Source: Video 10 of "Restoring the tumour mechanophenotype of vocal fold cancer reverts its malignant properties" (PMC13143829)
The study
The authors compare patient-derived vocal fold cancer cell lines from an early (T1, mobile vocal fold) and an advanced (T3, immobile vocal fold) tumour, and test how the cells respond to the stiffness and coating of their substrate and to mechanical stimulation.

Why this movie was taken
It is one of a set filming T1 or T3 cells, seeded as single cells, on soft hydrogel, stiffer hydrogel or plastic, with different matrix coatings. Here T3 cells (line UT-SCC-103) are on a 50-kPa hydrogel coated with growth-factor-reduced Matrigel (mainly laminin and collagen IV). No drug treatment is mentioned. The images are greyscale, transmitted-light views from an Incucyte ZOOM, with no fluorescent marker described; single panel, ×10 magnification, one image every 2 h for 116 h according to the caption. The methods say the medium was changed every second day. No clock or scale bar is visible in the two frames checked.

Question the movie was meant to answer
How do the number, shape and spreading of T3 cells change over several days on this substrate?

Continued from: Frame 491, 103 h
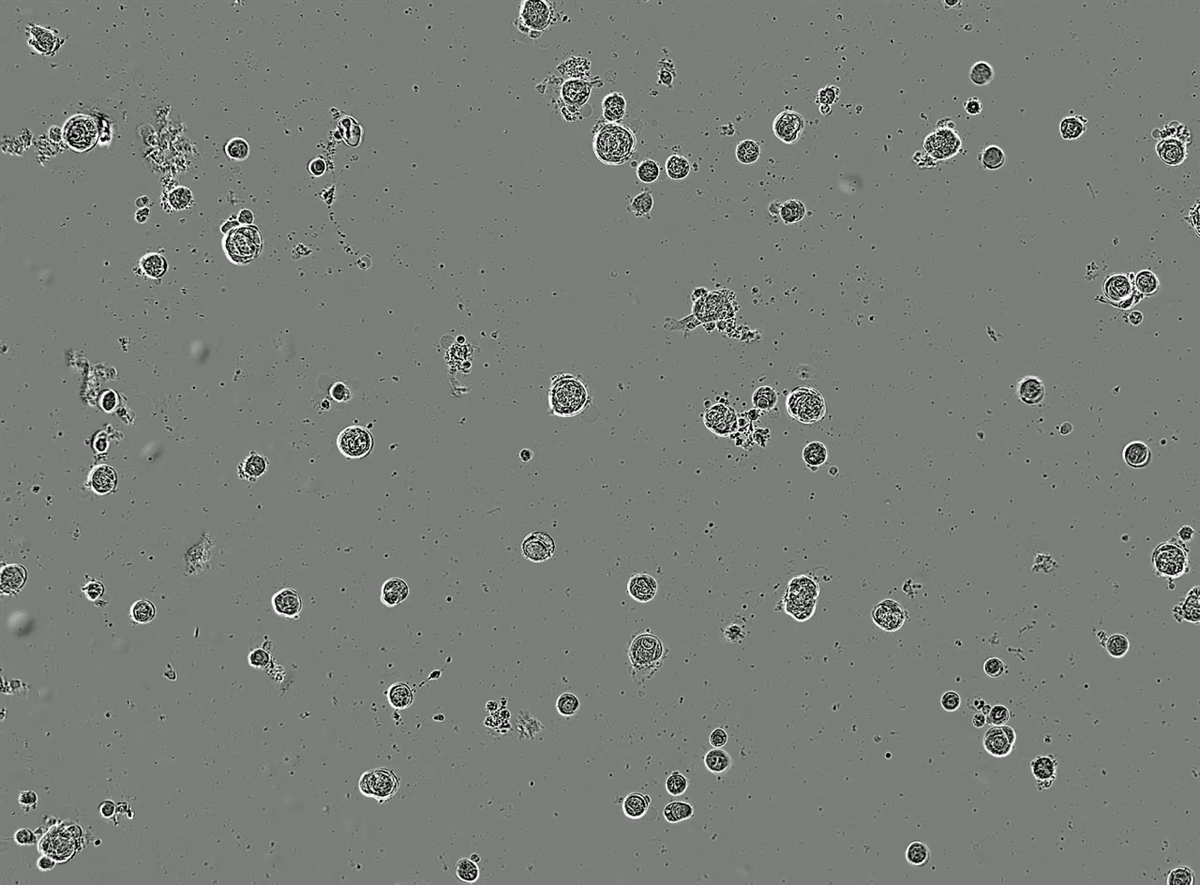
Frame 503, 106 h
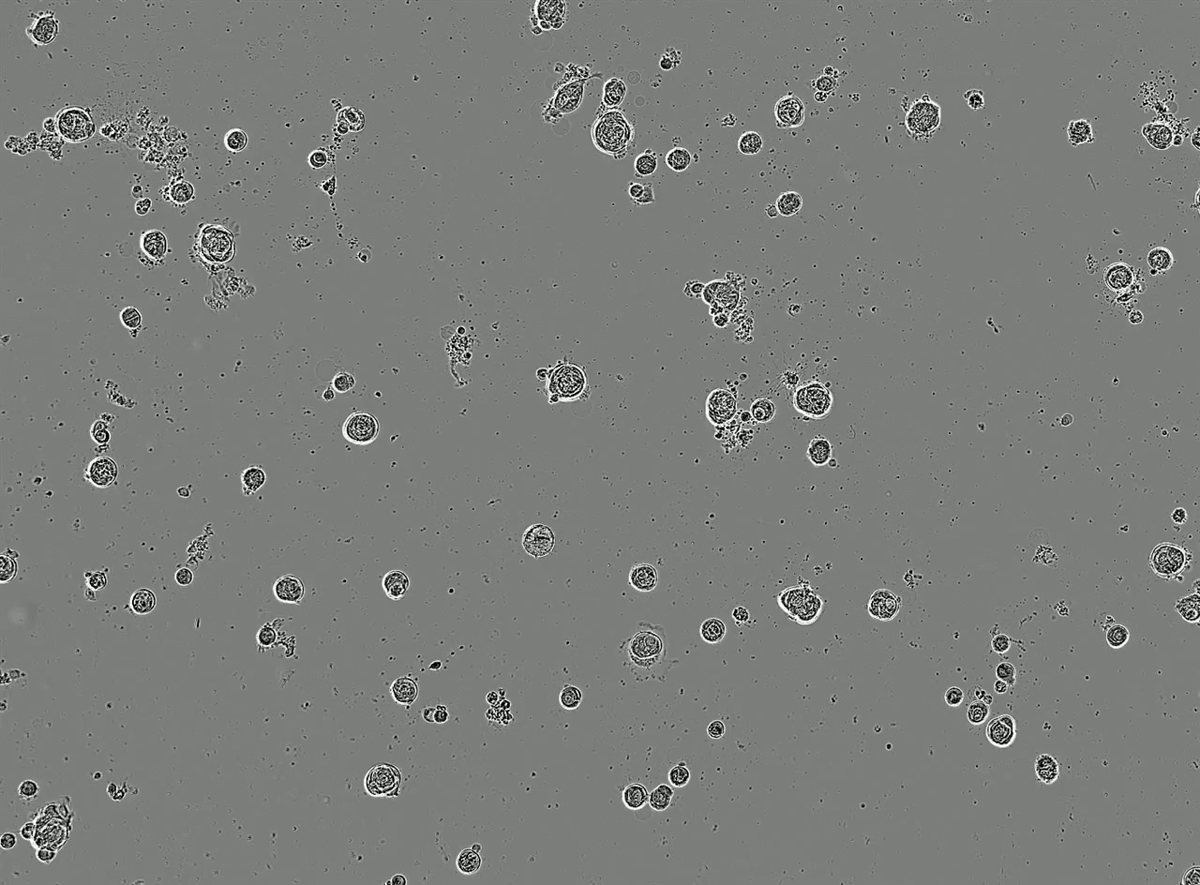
The T3 cells again include loose bodies and a few with real hold. Isolated round cells at right vanish and others appear at lower centre, and the large upper-left aggregate shifts and loses its two small satellites while ragged debris appears beneath it. The amount of movement is ordinary for a 2-h step, so weakly held cells rolling or crawling explain it without a general flow; some satellites may instead have been absorbed.

Traction is local and brief in some bodies and growing in others. The central aggregate loses its wedge-shaped process and becomes a cluster of round bodies, so the tension I noted at 103 h did not last. The granular aggregate at upper centre instead elongates into a spindle once more. The lower-centre body keeps its place and its thin margin now reaches out on most sides, consistent with a lamella gaining ground. The beaded upper-left trail stays in place, so residues can remain attached after a cell shrinks.

The granular cap on the right-edge aggregate scatters into a cloud while its core stays whole, again suggesting death among poorly integrated cells. The oblong centre-right mass becomes broader and lobed, not yet a sphere. Net growth remains unseen.

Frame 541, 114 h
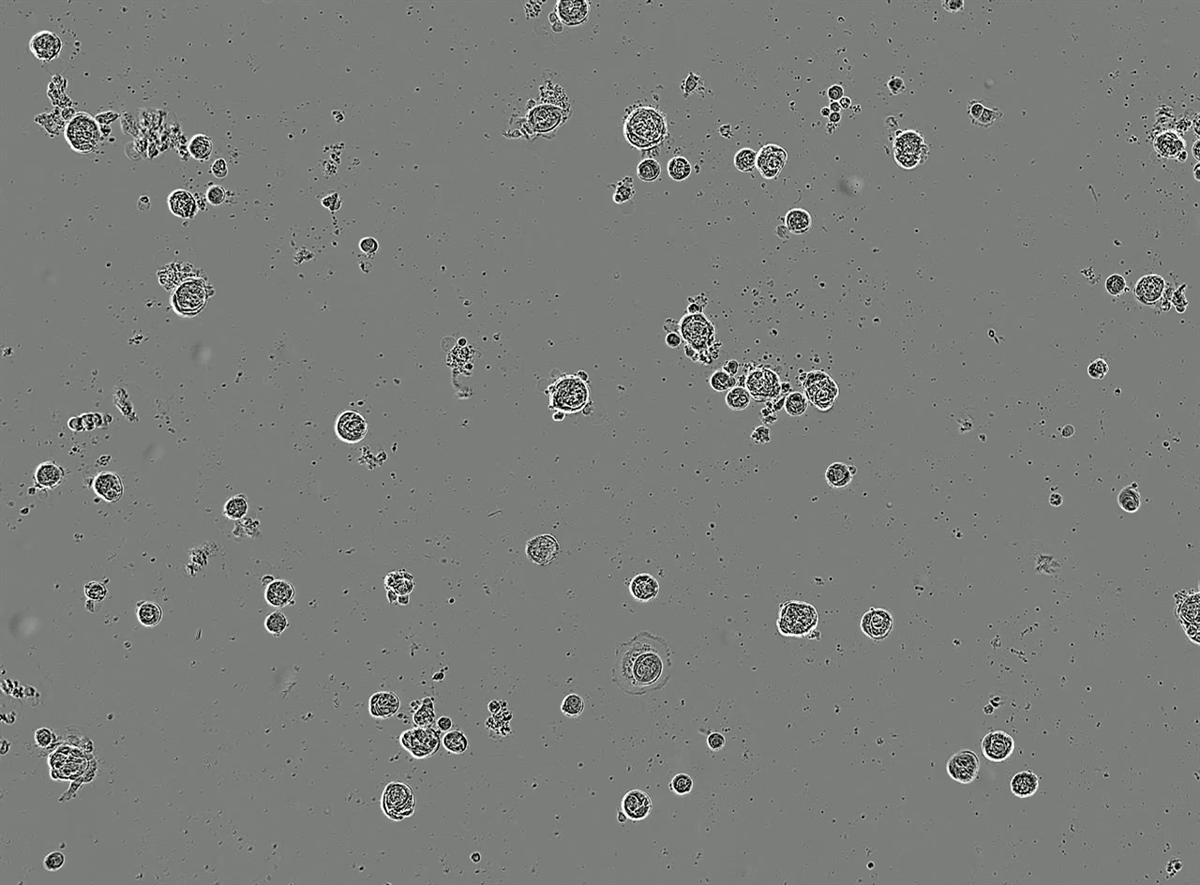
The T3 cells still favour cohesion over lasting spread, with one clear exception. At upper centre, a small sphere resting on the largest aggregate is absorbed between 108 and 110 h, and the lobed centre-right mass continues to compact. The granule-linked aggregates stay apart until 112 h, then draw into a contiguous chain with several round cells by 114 h, a contact that may yet reverse. A new cluster at lower left of centre probably includes loose cells carried in.

Traction remains variable: the central cluster smooths into a teardrop by 110 h and shortens by 114 h, while the upper-centre spindle rounds within a granular fringe by 108–110 h and is tapering on one side by 114 h.

The exception is the lower-centre body, which stays put while its thin, scalloped margin broadens until, at 114 h, it surrounds the thick centre at about twice its width. Such a ruffled skirt, built up steadily since about 101 h, looks like a spreading lamella held by adhesions, so this surface can support spreading; swelling in a failing cell is less likely but not excluded. Net growth remains unseen.

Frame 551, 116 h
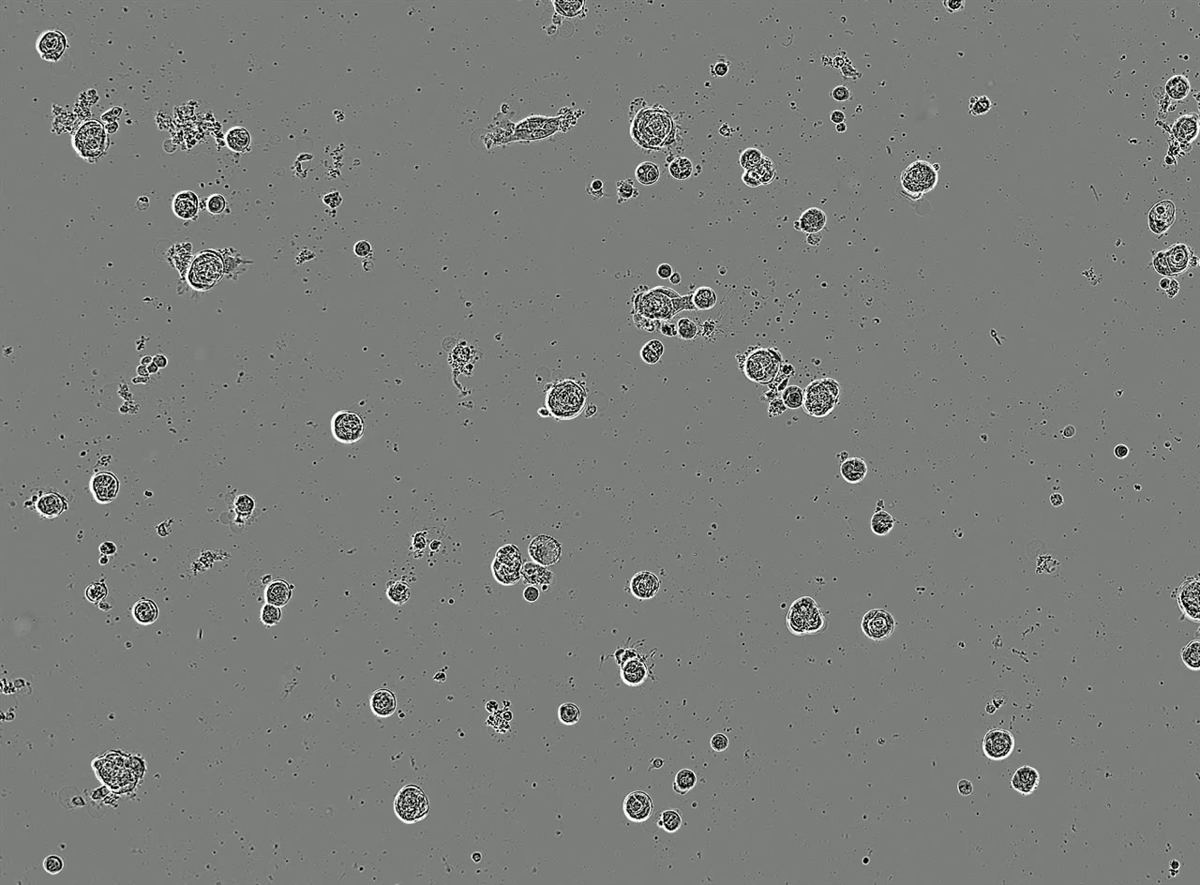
The T3 cells finish much as they have behaved since the first day, cohesive and contractile but with little lasting anchorage. Traction does return briefly: the upper-centre body, tapering at 114 h, draws out fully into a spindle with granules at its tips. The central aggregate extends a neck toward a round cell, near faint lines that could be retraction fibres.

The contact chain partly reverses. Two round cells leave its left end, perhaps joining those around the central aggregate, while granular material and one cell still link the two large spheres. The lower-left-of-centre cluster vanishes as a similar one appears higher up beside a lone sphere, probably carried there intact. Many bodies change place in this step, as T3 cells on the companion collagen–fibronectin gel also do, so handling, perhaps a medium change, probably moved some of them.

The lower-centre cell loses its whole broad margin within 2 h, leaving a round body, a dark lump and fine fibres radiating from its old footprint. That resembles sudden recoil from real attachments, perhaps triggered by the same disturbance, though injury or death could look similar.

Over 116 h the seeded singles became mostly rounded aggregates, with no sheet. Separate bodies roughly halved, but merging means this does not measure cell number.

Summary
The T3 cells behave as a contractile, cohesive population whose hold on the substrate rarely lasts. At 0 h they are mostly singles and small groups, a mix of round, spiky and flattened cells, and nearly all change place within 2 h. By 15 h they move much less and rounding and clumping prevail; over the following days neighbours gather into compact aggregates. Some aggregates fuse (61–65 h, 67–72 h), while others touch and part again (80–89 h, 101–103 h). Cell–cell adhesion and cortical actomyosin tension probably drive this, although neither was labelled.

Traction persists in bursts: strands and spindles form and usually recoil within hours (19–21 h, 23–27 h, 27–34 h, 50–53 h, 70–72 h). A few cells hold on longer: one stays flattened from 32 to 44 h before it fragments, and another builds a broad lamella from 101 to 114 h, then loses it within 2 h. Meanwhile some cells swell, become granular or fragment, leaving debris through to the end. Unusually many bodies change place at 63–65, 93–95 and 114–116 h. The first and last steps are also disturbed in the companion T3 movie on collagen–fibronectin, so handling, perhaps medium changes, is likely. At 116 h rounded aggregates predominate, and no sheet has formed.

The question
Partly answered. Shape and spreading are clear: the mixed population at 0 h is largely rounded and clustered by 59 h and stays so, with only occasional spread cells. Separate bodies fall from about 144 to 91 at 59 h and about 77 from 82 h onward, while large ones (over about three times a typical single cell's area) rise from 10 to about 24. Merging, death and movement all contribute.

Cell number is not resolved. "No net growth" rests mainly on counting bodies. Spheres may hide many cells, and at two places (42–46 h and 59–65 h) one spread cell is followed by two, plausible divisions. A net gain or loss cannot be excluded.

The companion movies, one field each, narrow the cause. T1 cells on the same gel and coating spread into growing sheets. T3 cells on Matrigel-coated plastic spread and cover almost the whole field, so this line can spread and grow on that coating. T3 cells on 50-kPa collagen–fibronectin gel also end mostly as aggregates, so Matrigel alone is not the cause. A T3 response to the gel fits, but gel and plastic differ in more than stiffness, and one line cannot represent a tumour stage.

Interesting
Aggregates may sort out damaged cells. Fusing spheres at 61–74 h carry granular caps, and caps scatter from intact cores at 89–91 h and 103–105 h. Differential cohesion could explain this, but debris may simply stick. Moderate confidence; test with a death dye, labelled E-cadherin and cadherin blockade.

Spreading is reversible. The upper-centre body is a spindle at 101 and 105 h, rounded at 103 and 108–110 h, and a spindle again at 116 h. Adhesions may repeatedly fail under tension. The shape changes are clear, the mechanism is not; test with traction-force microscopy, labelled paxillin, and integrin or myosin perturbation in a perfused chamber.

Vacuolated bodies recur (0, 30 and about 99 h), some apparently enclosing a rounded body. In entosis, cadherin contacts and actomyosin drive one cell into another, and the host can use its nutrients (PMC11059358); stress swelling or a small, curved clump could look similar. Low confidence; test with mixed-colour cells, membrane and lysosome labels, confocal sections and ROCK inhibition.

